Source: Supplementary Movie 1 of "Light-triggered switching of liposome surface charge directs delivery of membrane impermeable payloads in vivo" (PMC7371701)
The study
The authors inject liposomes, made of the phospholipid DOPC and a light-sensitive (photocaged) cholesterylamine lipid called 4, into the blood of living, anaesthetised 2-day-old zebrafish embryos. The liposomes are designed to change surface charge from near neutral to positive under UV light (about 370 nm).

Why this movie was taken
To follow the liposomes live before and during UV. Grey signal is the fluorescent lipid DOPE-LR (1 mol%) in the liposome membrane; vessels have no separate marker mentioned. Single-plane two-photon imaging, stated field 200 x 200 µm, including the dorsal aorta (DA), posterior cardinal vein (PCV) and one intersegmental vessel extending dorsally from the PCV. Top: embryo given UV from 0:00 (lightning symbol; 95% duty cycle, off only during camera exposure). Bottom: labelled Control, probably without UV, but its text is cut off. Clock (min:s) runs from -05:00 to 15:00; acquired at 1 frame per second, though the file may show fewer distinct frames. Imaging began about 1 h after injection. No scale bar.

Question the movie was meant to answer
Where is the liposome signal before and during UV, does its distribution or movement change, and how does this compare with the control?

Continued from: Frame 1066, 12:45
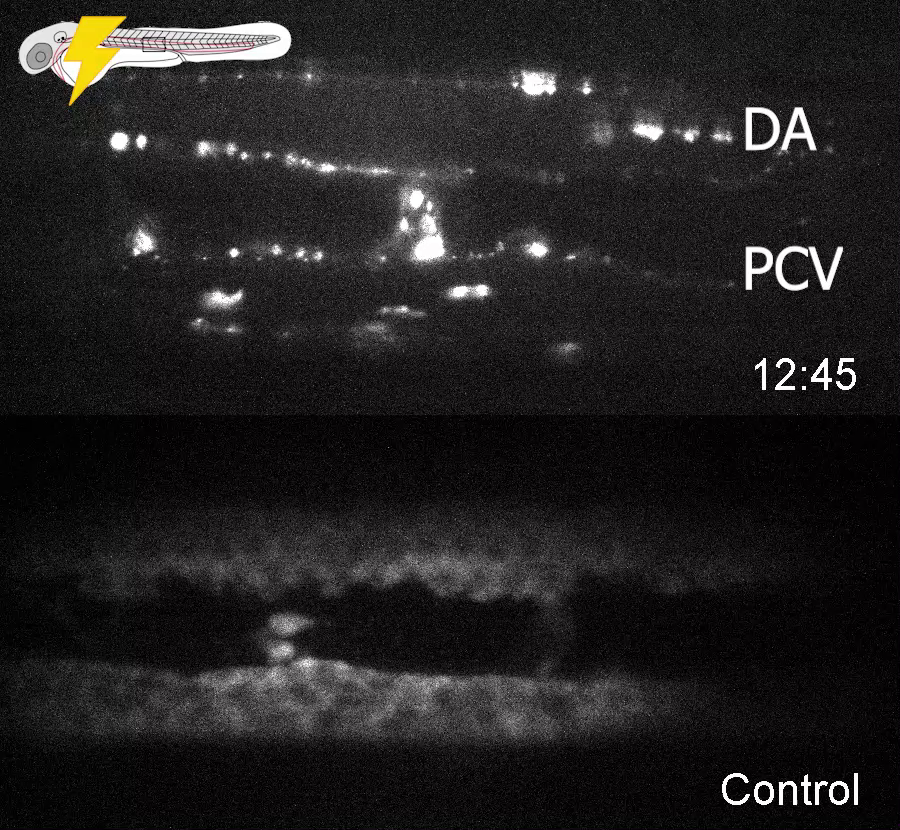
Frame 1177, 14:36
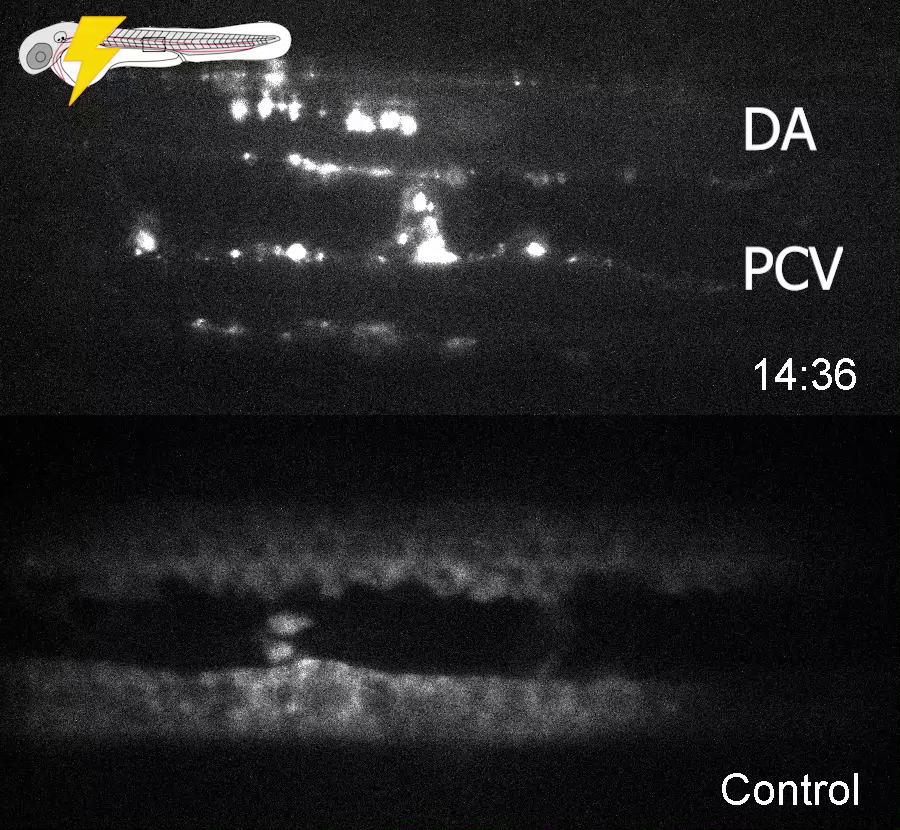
The vessel lining has reached a near-steady state: it keeps most captured liposomes and gains few more, although clusters still arrive. Most of the beaded DOPE-LR rows on the aorta's ventral wall and vein's dorsal wall hold position, and the separate patches that sharpened in the connecting vessel by 12:45 persist. That consolidation therefore reflects lasting binding or uptake, not passing clusters. A small new deposit on the vein's ventral wall, present from about 12:50, also stays.

Attachment is not always rigid. One bead on the aorta's ventral wall creeps tailward, covering about 4 µm between 13:30 and 14:20, and closes up on the row ahead of it while a neighbouring bead stays still. This is the usual direction of aortic flow, so slow rolling is likely, though a cell crawling with its cargo would look similar.

The bright bodies beside the aortic walls at 12:45 were gone by 12:48, so they had not attached firmly. Large clusters are nearly absent from the main vessels at 13:21 and 14:00, but return in between and again at 14:36. At 14:36 one bead on the vein's dorsal wall is enlarged and the venous-end deposit spreads along the vein; both could be fresh captures or passing clusters.

The control's aorta and vein stay labelled, its patch remains in place, and its walls stay free of beads.

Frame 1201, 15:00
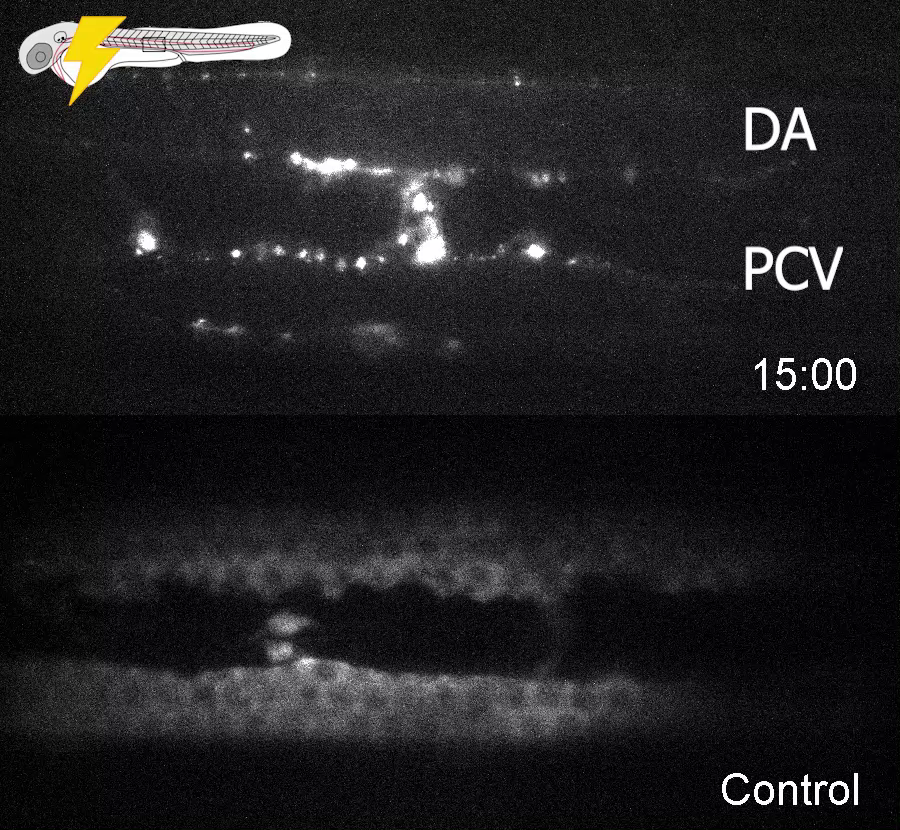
The vessel lining ends the movie retaining most of its captured liposomes while still occasionally gaining more. A DOPE-LR deposit on the aorta's ventral wall enlarges by 14:45 and keeps its place through 15:00, so an aggregate has probably lodged beside existing beads, although longer retention is untested. It lies in the row that the creeping bead has just joined, but the increase is too sudden to come from that small bead alone.

Of the two possible captures at 14:36, the spread at the venous end had gone by 14:39 and the enlarged vein bead by 14:42, so both were brief contacts. An elongated body below the venous end at 14:48 leaves within three seconds. New spots on the vein's dorsal wall at 15:00 are too recent to call attached.

The control's aorta and vein stay labelled, with its patch in place and walls unbeaded. Together, the two embryos support UV-triggered transfer of liposomes from plasma to endothelium, probably through uncaged positive charge. The movie cannot separate surface binding from uptake, and without confirmed control conditions it cannot exclude UV effects on the vessels themselves.

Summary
Plasma carries liposomes through the aorta, vein and connecting (probably venous intersegmental) vessel, where they either keep circulating or are captured by the endothelial lining. From -05:00 to 00:00, DOPE-LR filled all three vessels at a steady level, with no beaded wall deposits. Fixed puncta formed within the first minute of UV at the connecting vessel's venous end and on the vein's ventral wall, and along the vein's dorsal wall from about 01:45. By 05:00 plasma signal had fallen by about 70% and the vein's dorsal wall carried a stable beaded row. Afterwards few small sites were added, but existing ones grew and some large clusters lodged on the vein, at 06:42 and about 08:30. From 10:00 to 15:00 the lining mostly retained its deposits while clusters passed in bursts. One deposit rolled, stuck at 10:09 and left by 11:30; a bead crept along the aorta; another cluster lodged there by 14:45. This sequence fits uncaging of lipid 4, followed by attraction of positive membranes to the negatively charged glycocalyx and to one another. Charge, binding partner and endocytosis were not measured. The control's main vessels dimmed only by about 10-15%, without beaded walls.

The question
The movie answers where the liposomes are clearly, but why they move only partly. Before UV they are mainly in plasma (-05:00, 00:00). During UV they move to fixed wall puncta and mobile clusters (02:30, 10:00), and wall deposits persist to 15:00. The control at the same times keeps a filled aorta and vein and lacks both beaded walls and bursts of large clusters. Its connecting vessel loses more than half its signal, probably through a slow focal shift. The difference therefore follows UV, if the control was indeed unirradiated. The paper's Supplementary Movie 2, of dye-filled liposomes in an irradiated tail, also shows puncta by about 04:05, labelled there as immobile by 08:38. One embryo per condition here, possible bleaching and a single plane limit how much plasma loss can be assigned to capture. UV applied to embryos with non-caged liposomes would be needed to exclude an effect on the vessels themselves.

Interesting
First, large circulating clusters appear under UV and come in bursts, notably at 10:00 and 10:54. Liposomes may aggregate in blood, perhaps bridged by plasma proteins, or coat blood cells. Their presence is clear, but their identity and number are uncertain, since scanning repeats moving bodies. The regular round dark spots in the plasma cannot help identify blood cells, because they stay fixed and match between embryos. Faster imaging with labelled erythrocytes, and UV on liposomes in isolated plasma, would help separate these.

Second, wall capture is uneven and partly reversible: the connecting vessel and the vein's dorsal wall collect strong deposits, while much of the aorta's dorsal wall carries only faint beads, and some attached bodies roll or detach. Local shear, glycocalyx or venous endothelial receptors could explain this. I am moderately confident, since the focal plane affects which walls are seen. Volume imaging with flow mapping, glycocalyx digestion or stabilin mutants would test it; stabilin-2 clears near-neutral polymer particles and mainly anionic ones in zebrafish (PMC9665412), so a role for cationic liposomes is open.

Third, the control's patch above the vein brightens before 00:00 and resolves into two compact bodies by 10:00. This could be UV-independent uptake by endothelial cells or a macrophage, or plasma trapped in a branch. My confidence is low because the control's fine vessels fade and its aorta's ventral margin broadens over the same time, which suggests a focus shift; endothelial, macrophage and lysosomal reporters would distinguish these.

